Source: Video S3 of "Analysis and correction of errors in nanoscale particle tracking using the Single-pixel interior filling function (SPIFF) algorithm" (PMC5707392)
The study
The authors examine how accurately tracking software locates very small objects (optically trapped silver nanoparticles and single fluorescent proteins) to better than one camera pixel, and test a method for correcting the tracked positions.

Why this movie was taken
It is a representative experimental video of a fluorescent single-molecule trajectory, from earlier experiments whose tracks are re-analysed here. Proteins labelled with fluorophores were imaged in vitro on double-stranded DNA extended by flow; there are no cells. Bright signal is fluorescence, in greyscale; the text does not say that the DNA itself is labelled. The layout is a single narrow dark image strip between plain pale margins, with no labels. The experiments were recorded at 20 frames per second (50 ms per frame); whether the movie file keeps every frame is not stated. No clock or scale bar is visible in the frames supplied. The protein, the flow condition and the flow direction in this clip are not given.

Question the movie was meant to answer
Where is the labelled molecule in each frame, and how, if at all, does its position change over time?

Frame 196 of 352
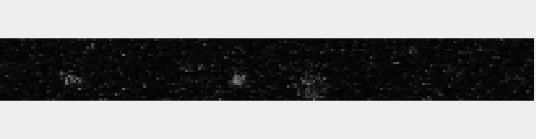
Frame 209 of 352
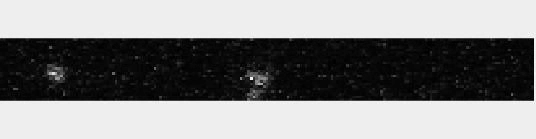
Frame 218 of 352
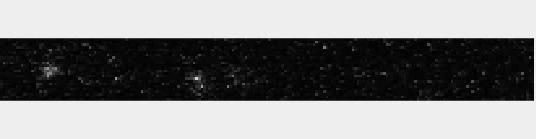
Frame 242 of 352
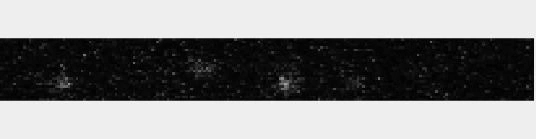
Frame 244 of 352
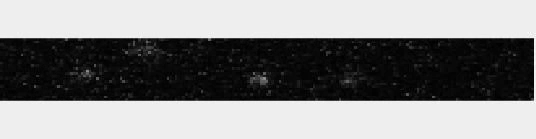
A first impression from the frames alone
The long outer hold is quiet in both directions, and sideways swings and shared motion follow its release. Seen: during the hold the outermost protein becomes compact and bright, and in the sampled frames 211-231 it barely moves either lengthwise or sideways. At frames 240-242 it fades and swings sideways, and the middle molecule shifts to the same side. The lengthwise co-movement of the two comes soon after (about frames 244-266). Established: a molecule merely stalled at a free, fluctuating DNA end should still wobble sideways. Inference: the protein, or the DNA at that point, may have been pinned to the surface. If so, release would return a doubly held DNA to a loose one and allow both molecules to move with it. This would help choose among the causes left open in the summary (sticky sequence, DNA end, adhesion).

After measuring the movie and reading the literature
Protein on DNA probably stuck briefly to glass
In one event in one movie, a glowing protein sliding along DNA stopped dead for about a second at its farthest point, roughly doubled in brightness and then wobbled again, which fits brief sticking to the chamber surface but was not tested directly.

The cause proposed here could not be tested directly, because the file shows neither the DNA nor the surface. What follows is one hold, in one of three tracked molecules, in one movie.

A labelled protein drifts leftward along flow-stretched DNA for about 200 frames and reaches its outermost point at frame 209 (kymograph). The first reader's main observation is right: it becomes compact, bright and still in both directions. In frames 221-239 its scatter is 1.04 px lengthwise and 0.64 px sideways, against 14.2 and 3.4 px after release, which is within simulated localisation error. Stillness in both directions appears in 11 of 22 ten-frame windows of the hold and in 0 of 474 elsewhere. Sideways quiet alone is not unusual: the molecule was as quiet sideways in frames 2-20 while moving far lengthwise.

Arrest begins before the sustained brightening. From 221 the protein is about twice as bright, and it dims within two frames of release. Brief surface contact is the best explanation (about 65%), because sideways wobble grows along this DNA and a protein merely stopped here should be unsteady. The brightness control is mixed. Three of four isolated transient spots are about as bright, but only one of these stays nearly still, and one is bright while moving. Stopping at the free DNA end remains a serious rival (about 20%): the molecule returns to the same place in 16 later frames, none as bright.

The claims about release are weaker. Both molecules swing to the same side at 241-243, but the middle one moves no later than the outer one while another particle drifts past. Lengthwise co-movement is strong in 244-266 (r=0.81), absent over the whole remaining track and negative in 267-290. Sideways co-movement was already strong before the hold (r=0.77), so it did not start at release. The middle molecule's lengthwise spread is lowest during the hold over 20-frame windows, but a quieter 10-frame stretch occurs later and its sideways spread is unchanged. Pinning of the DNA itself is not shown.

No other movie of the paper shows protein on DNA. The single-molecule section, Fig 5 and supplementary Figs S12-S13 do not report the hold. The principle is known: PMC4725763 separates surface-bound from DNA-bound static proteins by lower scatter and notes that surface-bound ones are brighter. What remains is one example of a reversible switch, useful mainly as a warning to mask such frames before measuring diffusion.

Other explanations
1. Stop at the free DNA end at full stretch, no surface contact (about 20%).
For: the leftmost limit recurs (46-54 px); later bouts are quiet sideways (y SD 1.5 and 1.2).
Against: those bouts have x SD 3.9 and 2.1 and aperture 30-37, versus 1.04 and 55.6; a free end should wobble most. It may well explain 209-220 and the returns. Untested: DNA end position unknown.

2. A second labelled protein joins, then leaves (about 10%).
For: near two-fold intensity (24540 vs 13899).
Against: 3 of 4 isolated spots reach similar intensity (their dye number is unknown); no partner identified arriving or leaving; does not explain lost sideways motion.

3. Tight sequence or end binding without the surface (about 4%).
For: recurrent place.
Against: does not explain sideways arrest or brightening.

4. Tracking, splice or display artefact (<1%).
Against: no repeated frames (minimum difference 2.84); the other molecules keep moving; no fluorescence at the site before or after (1.6).

5. For the joint swing only: flow pulse, passing particle or ordinary DNA fluctuation rather than detachment. Not excluded: the middle moves no later than the outer, a spot crosses at the time, and sideways coupling predates the hold (r=0.77).

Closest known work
Nearest: PMC4725763 (SMC on flow-stretched DNA, Nat Commun 2016), relevant passages opened.
Same: labelled protein on tethered, flow-stretched DNA; fluctuations grow with distance from the tether; surface-bound molecules have substantially lower positional SD than molecules static on DNA, used to tell them apart; surface-bound ones are brighter under near-TIR illumination (quantum dots on DNA at 68% of those on the surface); lasting static molecules often sit at or near the free end.
Differs: different protein; separate surface-bound molecules as the reference; in the passages read, no molecule going from sliding to surface-held and back, and no neighbour as a probe.
Left as new: one example of reversible switching, with an unproven neighbour effect.

PMC12377632 (PEG and tethered DNA, PLoS One 2025), passages opened: non-specific DNA binding to the flow cell at 10% PEG; no sliding protein.

PMC8615959 (review of 1D sliding, 2021), passages opened: names non-specific surface binding as a problem of these assays.

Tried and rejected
- First middle track jumped to passing spots; re-seeded by eye, with 216-217 blanked.
- Outer post-release y SD of 4.1-4.2 was inflated by frame 273; corrected to 3.4.
- My earlier statement that solitary spots of matching brightness 'stay put' was too strong: refitted, only 1 of 4 is near-still in both axes and 1 of 4 is dim; edge-truncated apertures had overstated two of them.
- Brightness as a general marker of arrest: rejected (r=-0.11 and 0.04).
- Sideways quiet as sufficient proof of pinning: rejected (frames 2-20).
- Middle leading outer by 2-3 frames as a rule: rejected, reverses at 267-290.
- Stable co-motion with the third molecule: none (O-T 0.50, then -0.90).
- Permanent speck at the site: none.

